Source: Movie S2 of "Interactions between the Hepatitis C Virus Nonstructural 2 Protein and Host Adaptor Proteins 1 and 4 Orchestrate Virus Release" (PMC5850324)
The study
The authors ask which host adaptor protein (AP) complexes, which sort cargo into vesicles, are used by HCV in late steps of its life cycle. They work in Huh7.5 human hepatoma cells, combining protein-binding assays, gene depletion, infectivity assays and live imaging.

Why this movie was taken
It is one of two example movies of the same marker pair. Cells were infected with HCV carrying a tetracysteine tag in the core protein (TC-core; no other mutation or drug is mentioned for this movie) and transfected with AP-4-mCherry. At 72 h after infection they were labelled with the biarsenical dye FlAsH and filmed by time-lapse fluorescence microscopy. Green is TC-core, red is AP-4; overlap appears yellow. It is a single small merged crop, 60 by 72 pixels, 23 frames. Frame interval and scale are not given in the available text, and no clock or scale bar is visible in the frames shown.

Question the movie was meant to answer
How do the viral core and AP-4 signals behave over time, in position and movement, relative to each other?

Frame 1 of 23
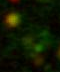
This is a small patch of cytoplasm in a hepatoma cell three days into HCV infection, when new virus is being made and exported. Core is the capsid protein. From other work, it gathers on lipid droplets, is packaged with viral RNA at nearby ER membranes, and the enveloped particles leave through the secretory pathway. AP-4 is a four-subunit, clathrin-independent coat that Arf1 recruits to the trans-Golgi network, where it selects cargo for outgoing vesicles. The experiment asks whether core and AP-4 share a carrier. If they do, their signals should move together, not just cross paths.

At the start, core and AP-4 are in several combinations. The brightest punctum carries both, with AP-4 weighted to one side and core to the other, so they may occupy adjoining parts of one structure or two neighbours too close to resolve. Another compact punctum is almost entirely core, with a dim, AP-4-richer one beside it, and an AP-4 structure at the crop edge has little core. Association is therefore partial, as expected if AP-4 meets core at only one step. FlAsH cannot tell virions from other core pools, and one frame cannot separate shared transport from chance overlap.

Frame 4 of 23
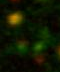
Core and AP-4 stay together in the brightest structure, which favours a physical link over chance crossing, though it has moved too little to show shared transport. This punctum only jitters within about its own width, as a tethered or confined compartment would. AP-4 lies on one flank of the core, then another, and the mixture becomes richer in AP-4. That could be a structure turning, two attached neighbours shifting, or small movements between exposures if the channels were taken in sequence, so I would not read it as coat recruitment yet.

A fainter mixed punctum, between this one and the core-rich spot, is more mobile. It appears to shift away from the core-rich spot, its two signals overlap most just before the current frame, and then core sits beyond AP-4. Separation or motion between exposures could explain that offset. The core-rich spot and the AP-4 punctum beside it hold their places without merging, so proximity alone does not bring the two together.

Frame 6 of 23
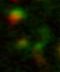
Core has shifted off AP-4 in the brightest structure, the first clear displacement of one signal relative to the other there. The two coincide almost fully in frame 5. One frame later most core lies about half a punctum's width or more away, while AP-4 stays near its old position and a mixed zone still joins them. A core-containing carrier could be pulling or budding away from an AP-4-coated membrane, or two attached compartments could be rotating. If the channels were exposed in turn, a single carrier starting to move would look the same. The next frames can distinguish these: AP-4 following would mean joint transport, whereas a widening gap would mean separation.

The fainter mixed punctum has regained its overlap, which weakens separation as the reason for its earlier offset. The core-rich spot stretches, then becomes compact again, with weak mixed signal now between it and the neighbouring AP-4 punctum. That is probably blur or brief contact, not fusion.

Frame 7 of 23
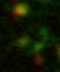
AP-4 has followed core, so the brightest structure is now moving as one unit. AP-4 jumped about three-quarters of a punctum's width in the direction core had already shifted, core advanced about half a width, and the two again largely overlap, with core still at the leading edge. By the test set at frame 6, this favours joint transport over core budding away from a stationary AP-4 membrane. AP-4 now lies almost exactly on the line between core's last two positions, as expected if one carrier was caught at two moments because the channels were exposed in turn. Two linked compartments moving slightly out of step remain possible.

The core-rich spot and its AP-4 neighbour stayed put, so drift of the cell or stage cannot explain the step. It is probably motor-driven along a microtubule, though one step cannot establish direction or exclude a loosened tether. A weak AP-4 tail remains near the old position, which may be blur during the move or membrane left behind. The fainter mixed punctum stays in place with both signals.

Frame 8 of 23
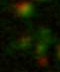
Core and AP-4 have partly come apart again as the brightest structure starts to turn, but the two are not moving in opposite directions. Both advance by about 40% of a punctum's width: AP-4 continues obliquely along the course core took one step earlier, while core has already turned onto a new heading. AP-4 therefore sits to one side of core, near the place where core changed course, with a mixed zone still joining them. One carrier rounding a bend, with the channels exposed in turn, would look like this. Two linked compartments pivoting is possible too, and nothing here requires budding, since the earlier offset closed within a frame.

The core-rich spot and its AP-4 neighbour shifted together by about a third of a punctum while remaining distinct, so local cytoplasmic movement or drift probably supplies part of this step, though not the difference in heading. Both signals in the carrier also dim by about a fifth, and the fainter mixed punctum is more diffuse; a common dimming suggests defocus better than loss of coat or core. AP-4's weak tail at the old position is less distinct, making membrane left behind less likely.

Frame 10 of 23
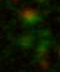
Core and AP-4 now travel together over two successive steps, stronger evidence for a shared or physically linked carrier than the single jump at frame 7. The brightest structure moves nearly a punctum's width into the patch, toward the other puncta. Both parts advance in each step; AP-4 rounds the bend after core has, and in each frame it lies almost where core was one frame earlier. The gap between their centres stays constant at about 40% of a punctum's width and a mixed zone persists, which weakens early separation. AP-4 thus repeats core's course, bend included, with a delay of somewhat less than a frame. One carrier exposed first for AP-4 and then for core would do this, and so would an AP-4 compartment towed behind core; either way the two share a route.

The fainter mixed punctum and core-rich spot hold nearly still, so drift cannot explain the run. Microtubule motors probably drive it, though no track is visible. The mixed punctum's AP-4 has faded, leaving mostly core, and the lone AP-4 neighbour is also dimmer, so bleaching or defocus is as plausible as coat loss. Weak mixed signal again spans the gap beside the core-rich spot, without fusion.

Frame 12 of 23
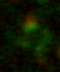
Core and AP-4 extend their joint run toward the other puncta, each covering about three-quarters of a punctum's width over the interval, so shared or physically linked transport is now better supported. AP-4 first gains on core, which takes a shorter step, and the overlap grows. Core then steps ahead and AP-4 follows less far, reopening the offset along the direction of travel.

An offset that narrows after a short step and widens after a long one is what one motor-driven carrier would give if the channels were exposed in turn. AP-4 again lies close to core's position one frame earlier, as it did around the bend, so one small delay accounts for the sideways offset there as well as the lead here. Core's lead therefore need not mean separate compartments, although two tethered ones advancing out of step are not excluded.

The fainter mixed punctum, still mostly core, stays nearly in place, arguing against drift. The core-rich spot dims and stretches into a streak toward neighbouring core signal, perhaps through defocus or regrouping. AP-4 weakens in the carrier while its core does not, and the lone AP-4 neighbour ends dimmer too. Bleaching of the AP-4 label or defocus fits, and partial uncoating cannot be excluded.

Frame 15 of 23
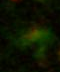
The core/AP-4 carrier has reached the neighbouring core compartments, advancing about another punctum's width with AP-4 still beside core. AP-4 first catches up with core, which takes a short step, giving almost full overlap at frame 13. Core then spreads ahead while AP-4 lags, so that by frame 15 AP-4 lies along the trailing side of the mixed zone. AP-4 keeps falling close to core's place one frame earlier. That supports transport along one route, and channels exposed in turn could produce the lag.

Core now forms a nearly continuous arc joining the carrier, the fainter mixed punctum and the near end of the core-rich streak. They may be docking or clustering, but fusion or core transfer cannot be claimed: the structures are unresolved, and from here the carrier's own core is hard to follow.

The carrier's AP-4 thins while AP-4 at the crop edge does not dim over the same frames, so bleaching alone is a poorer explanation than before. Defocus, spreading or some coat loss remain possible; the lone AP-4 neighbour's dimming and partial return suggests focus matters.

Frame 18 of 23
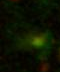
Core and AP-4 draw back together into one compact punctum, so their association outlasts the encounter with the neighbouring core compartments. At frame 16 core narrows into a streak with dim, spread AP-4 along one flank and only a weak mixed zone at one end. Overlap grows at frame 17, and by frame 18 the two largely coincide, with a little AP-4 on the trailing side. The closure suits a linked carrier that is slowing down, since a delay between exposures would then leave a smaller gap.

The mixed zone moves about two-thirds of a punctum's width and turns toward the lone AP-4 neighbour, perhaps slowed by crowding or a track change. Core in the punctum brightens by nearly half as the surrounding core arc fades, while AP-4 recovers only modestly, here and in that neighbour. Refocusing or regrouping of spread material fits both. Some core from the arc may also have joined, making the punctum core-richer, but the frames do not show a transfer. Partial loss of AP-4 from the carrier is neither shown nor excluded. The crowding leaves its identity with the original carrier probable rather than certain.

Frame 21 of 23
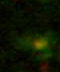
The core/AP-4 punctum has nearly stopped, yet the two proteins stay associated, so their link does not depend on the carrier moving. Core creeps forward by roughly a tenth of a punctum's width per frame. AP-4 lies on the trailing side at frame 19, then closes up, and by frame 21 the two largely overlap. The remaining offset is under a fifth of a width and its small changes in direction are close to the limit of localisation, so they do not distinguish adjoining domains or tethered compartments from one carrier exposed twice in turn. The smaller gap now that movement has slowed suits the latter.

The punctum's mixture shifts steadily toward AP-4, because AP-4 brightens by about half while core stays nearly constant. Bleaching of core therefore cannot be the main cause, and refocusing should have brightened both. AP-4 recruitment, or the return of AP-4 that had spread or left the focal plane, would fit; the frames cannot separate them. The lone AP-4 neighbour dims and recovers without joining. The carrier is probably paused or confined here, with no sign of lasting separation.

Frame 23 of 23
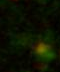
Core and AP-4 remain associated to the last frame, moving on together by about half a punctum's width toward the lone AP-4 neighbour. At frame 22 the punctum turns slightly core-richer, with AP-4 on its trailing flank, and by frame 23 it is AP-4-richer again. AP-4 relative to core thus dips by about a tenth and returns to its frame 21 level, so the AP-4 gain largely holds to the end of the movie. Whether it reflects recruitment, regrouping or focus stays open.

A second core lobe brightens just ahead of the punctum at frame 23. The punctum's main core peak still lies within the mixed zone beside AP-4, and weak core already occupied the lobe's place in earlier frames. A separate core compartment coming into focus or regrouping is therefore likelier than the carrier's own core pulling away. The AP-4 neighbour dims and shifts without joining.

Overall, AP-4 repeats core's route, including a bend, past steadier neighbours, which supports core and AP-4 sharing a carrier or linked compartments. The movie does not show whether that core is in virions, whether AP-4 drives the movement, or whether the carrier releases virus.

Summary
HCV core assembles with viral RNA near lipid droplets and the ER, and enveloped particles leave by the secretory pathway. AP-4 sorts cargo at the trans-Golgi network. In this patch of an infected cell the brightest structure carries both core and AP-4, a fainter punctum carries core with some AP-4 early on, and a core-rich spot carries little.

The bright structure jitters in place through frame 5, as if tethered. Core shifts first at frame 6 and AP-4 follows at frame 7. Both round a bend at frames 8-9 and advance together through frame 12, probably along microtubules, which carry core puncta in other work (PMC3252379) but are not labelled here. The pair reaches neighbouring core compartments by frame 15, draws compact by frame 18, then slows, with both proteins still associated at frame 23. The net shift is almost four times the punctum's width at half-maximum. Steadier neighbours rule out drift as the main cause. AP-4 follows core's route with a delay of roughly half to three-quarters of a frame, and the gap grows after long steps and shrinks after short ones. Tracking is less certain after frame 15.

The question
The movie answers partly. Core and AP-4 overlap in one main structure and move together, most convincingly at frames 6-12, where AP-4 repeats core's steps and its bend past steadier puncta. Their overlap is rarely complete while the structure moves, but a single short delay, as from channels exposed in turn, accounts for most of the offset. This supports co-transport in a shared or physically linked carrier. Other structures hold mostly core or mostly AP-4, so the association is selective. One carrier, unknown timing and crowding after frame 15 limit the claim. In the NS2-deleted example, core and AP-4 also partly overlap in a structure that hardly moves, so overlap alone does not report virus export. The movie shows neither that AP-4 is required nor that virus is released.

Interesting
1. Core lies ahead of AP-4 throughout the run. The simplest reading is one carrier imaged at two moments: this laboratory field has used alternating exposures for core and a partner (PMC3252379), though the sequence used here is unknown. Separate domains or a towed compartment are possible but not needed. A small steady offset, about a tenth of a width, could be channel registration. Confidence is moderate. Simultaneous two-channel imaging would test it.

2. AP-4 stays with the structure during its run, but its signal falls by about half relative to core by frames 16-18 and largely recovers by frames 21-23, after the carrier slows. Bleaching alone cannot recover; focus, mixing with nearby core, or partial loss and regain of AP-4 could explain it. In HeLa cells AP-4 is proposed to leave ATG9A vesicles soon after budding, with RUSC proteins linking them to microtubule transport (PMC6160451). AP-4 that travels with core would therefore be unusual, or the carrier may not be a simple vesicle, or tagged AP-4 may persist longer. Confidence is moderate that AP-4 persists, low on the cause. Endogenously tagged AP-4 imaged in three dimensions with RUSC2 and ATG9A would test this.

3. The carrier slows among core-rich compartments and ends near where the core-rich spot began, as that spot loses its distinct outline (frames 15-23). Docking, core exchange or chance crowding could explain this. Confidence is low. Photoconvertible core would detect transfer, and markers for lipid droplets, ER, Golgi and endosomes would identify the site.

